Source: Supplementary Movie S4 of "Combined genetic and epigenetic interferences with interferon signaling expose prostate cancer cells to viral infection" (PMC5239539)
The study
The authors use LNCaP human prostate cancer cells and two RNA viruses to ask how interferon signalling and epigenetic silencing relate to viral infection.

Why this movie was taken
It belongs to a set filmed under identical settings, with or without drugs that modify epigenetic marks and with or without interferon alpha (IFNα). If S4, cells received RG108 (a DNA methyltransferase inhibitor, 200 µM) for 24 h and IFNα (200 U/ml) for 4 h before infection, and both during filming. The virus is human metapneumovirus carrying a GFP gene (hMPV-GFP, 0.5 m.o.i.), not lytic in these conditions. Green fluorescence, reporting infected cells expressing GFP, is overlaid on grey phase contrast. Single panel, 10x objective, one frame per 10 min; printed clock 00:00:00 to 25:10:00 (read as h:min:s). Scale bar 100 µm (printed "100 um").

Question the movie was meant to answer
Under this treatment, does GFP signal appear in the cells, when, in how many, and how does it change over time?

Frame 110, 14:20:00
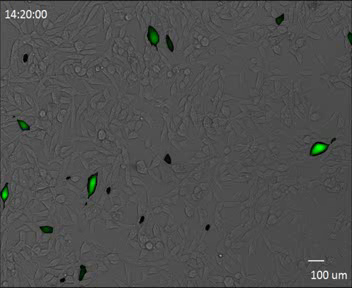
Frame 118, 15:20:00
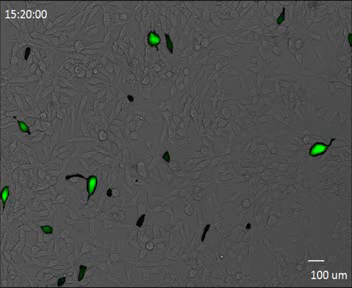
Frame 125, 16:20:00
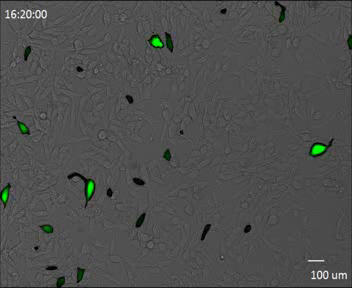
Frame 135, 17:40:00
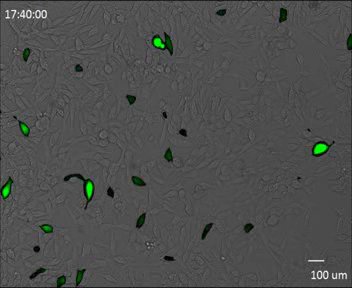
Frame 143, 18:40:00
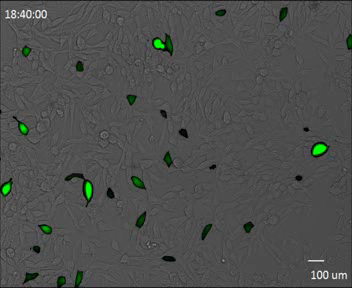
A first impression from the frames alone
Neighbouring infected cells reverse their order: an earlier infection stays dim while a later one becomes very bright. The small cell beside the bright early cell is detectable by 13:20 but remains barely above detection at 25:10, about 12 h later. A close neighbour first detectable at about 15:30 has measurable GFP by 17:00 and is among the brightest cells by 22:20. The cell touching the bright early cell, positive since about 14:20, also stays dim. Onset time alone therefore does not explain brightness, and cells sharing medium, drug and interferon differ strongly in the rate or ceiling of viral output. A guess is that dim, persistent cells have regained part of the interferon response and hold the virus at low output. Input dose, defective genomes, cell thickness or cell-cycle state are alternatives. If RG108 acts cell by cell, this mixture is where it would show.

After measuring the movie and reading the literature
Later-infected cell outshines its earlier-infected neighbour
In one dish, a prostate cancer cell that showed virus-made GFP about two and a half hours before its neighbour ended several times dimmer than it, and a minority of such mismatches also occurs in dishes without the drug or without interferon.

What decides the suggested mechanism, an interferon-response readout in the same cells, does not exist for these films, so cause is untested.

What is seen: a cell that lights up first need not become the brightest. In the RG108+IFNα film (identity confirmed against Fig. 6B), a small cell beside an early bright cell shows virus-driven GFP from about 13:10. A neighbour a few cell widths away appears at about 15:30-15:40, passes it within about two hours, and clips the display by frame 157. The frame series shows one continuous dim cell, without division or exchange. It is slow rather than frozen. At the end the displayed totals differ 13-fold, but the display hides all signal below a threshold; plausible hidden offsets reduce this to 3.6-7.2-fold without changing the order. The third cell, touching the bright one, reaches a peak of 93, so it does not belong with the dim cell.

The pair is an example, not the rule. In S4, 23 of 175 pairs (13%) with a later start of two hours or more end reversed by at least 1.5-fold, only one by five-fold; among close pairs it is 1 of 17. Reversals also occur untreated (37/326), with IFNα (552/5054), RG108 (234/1026) and TSA (5/39), with overlapping bootstrap ranges. The spread of five-hour output is similar in all. Onset does matter a little: later cells are slower in S2 and S3 (p=0.002 and 0.014). The supported claim is therefore narrow: onset alone does not set brightness.

Evidence is mixed on interferon. Against it, S4 shows no excess of reversals, and very dim lasting cells occur with IFNα alone (11/95; example), a treatment the paper found ineffective in these JAK1-deficient cells. For it, none were counted in untreated cells (0/25), RG108 alone has the most reversals and 6/52 such cells (example), and bulk STAT1 and IRF7 rise about four-fold with RG108+IFNα. One field per condition and unequal display gain make this a lead only. I favour ordinary variation in viral output, from input genomes, defective genomes, early chance or cell state, which the film cannot separate.

The paper plots field totals and percent positive, not single cells. Comparable heterogeneity is known for VSV in PC3 prostate cells (PMC4713429), poliovirus (PMC8100109) and, as genome mosaics independent of IFNAR1, Sendai virus and RSV (PMC5630589). What is left as new is this example in hMPV-infected LNCaP cells.

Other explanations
1. Dim cells regained an interferon response cell by cell (about 10%). The needed test, an ISG readout in the same cells, cannot be run. For: RG108 alone (S3) has the most reversals, 234/1026; very dim persisters were 0/25 in untreated cells; Fig. 5 (viewed) shows RG108+IFNα raising STAT1 about 4.6-fold and IRF7 about 3.7-fold with very wide error bars for STAT1, bulk RNA. Against: the named movie S4 has no more reversals than untreated or IFNα-only movies; IFNα alone, which gives near-zero induction and no protection, still has 11/95 very dim persisters (one checked by eye); the paper finds no gain in STAT1 activation with these drugs.
2. Defective genomes or poor particles in some cells (about 25% as one contributor within the best explanation). For: PMC5630589 shows SeV and RSV cells differing in defective/full-length content independently of IFNAR1 and MAVS. Untested for this hMPV stock.
3. Two discrete classes (about 10%). BIC prefers two components in S4 (17.1 v 21.6), S2 and S7, one in S1 and S3; thresholding can also make a low tail, and S4 has only 22 cells.
4. Size, thickness or threshold alone (about 8%). Area differs (84 v about 200 px), mean displayed intensity also differs about 5-fold; the hidden pedestal shrinks the ratio but does not undo the order up to 200 units. Thickness is not measurable here.
5. Bleed-through, swap or division (about 3%): not seen in the frame series.
6. Late cell infected by more genomes from a producing neighbour (about 5-10%): untestable; it does not touch the early cell.

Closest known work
Nearest opened: PMC4713429: VSV in PC3 prostate cancer cells with an IFIT2 reporter; single-cell trajectories with delay, growth rate, rise and maximum, and extensive heterogeneity in timing and level. Same: negative-strand RNA virus reporter, prostate line, time-lapse. Differs: VSV, IFN-competent line, real ISG readout, no epigenetic drug.
PMC8100109 (opened): poliovirus-GFP traces; says maximum and slope are mainly virus-determined, start and midpoint cell-determined, and cell cycle was excluded there. Differs: lytic positive-strand virus.
PMC5630589 (opened): SeV/RSV defective-genome-high and full-length-high cells side by side, independent of IFNAR1/MAVS. Differs: fixed-cell RNA FISH, no onset order.
Abstract only: PMC5826275, PMC7019491, PMC10901367, PMC11755921 (uneven single-cell response to DNMT inhibitors).
Left as new: only the example itself, hMPV in JAK1-deficient LNCaP cells, with reversal counts. One targeted search found no hMPV single-cell kinetic paper; that is weak evidence of absence.

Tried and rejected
Peak-intensity reversals (S1 16/560, S2 1023/8988, S3 661/2356, S4 66/308, S7 0/85) suggested an RG108 effect, but S1 saturates and S7 has a ceiling near 230, so ties hide reversals; with totals the S4 excess vanishes and S3 falls from 23% to 16% when a pedestal of 200 is added. My earlier wording that 13-fold was a lower bound was wrong: the pedestal lowers it to 3.6-7.2. 'Rate independent of onset' was also too wide: S2 and S3 show a weak significant onset effect. Bimodality: inconsistent. Spatial clustering: not found in S4. First tracker run failed and was rerun. Automatic tracks in crowded S2 are indicative only; keeping merged tracks changes little (S4 31/232, S1 64/528, S2 692/5957, S3 317/1426, S7 9/49).

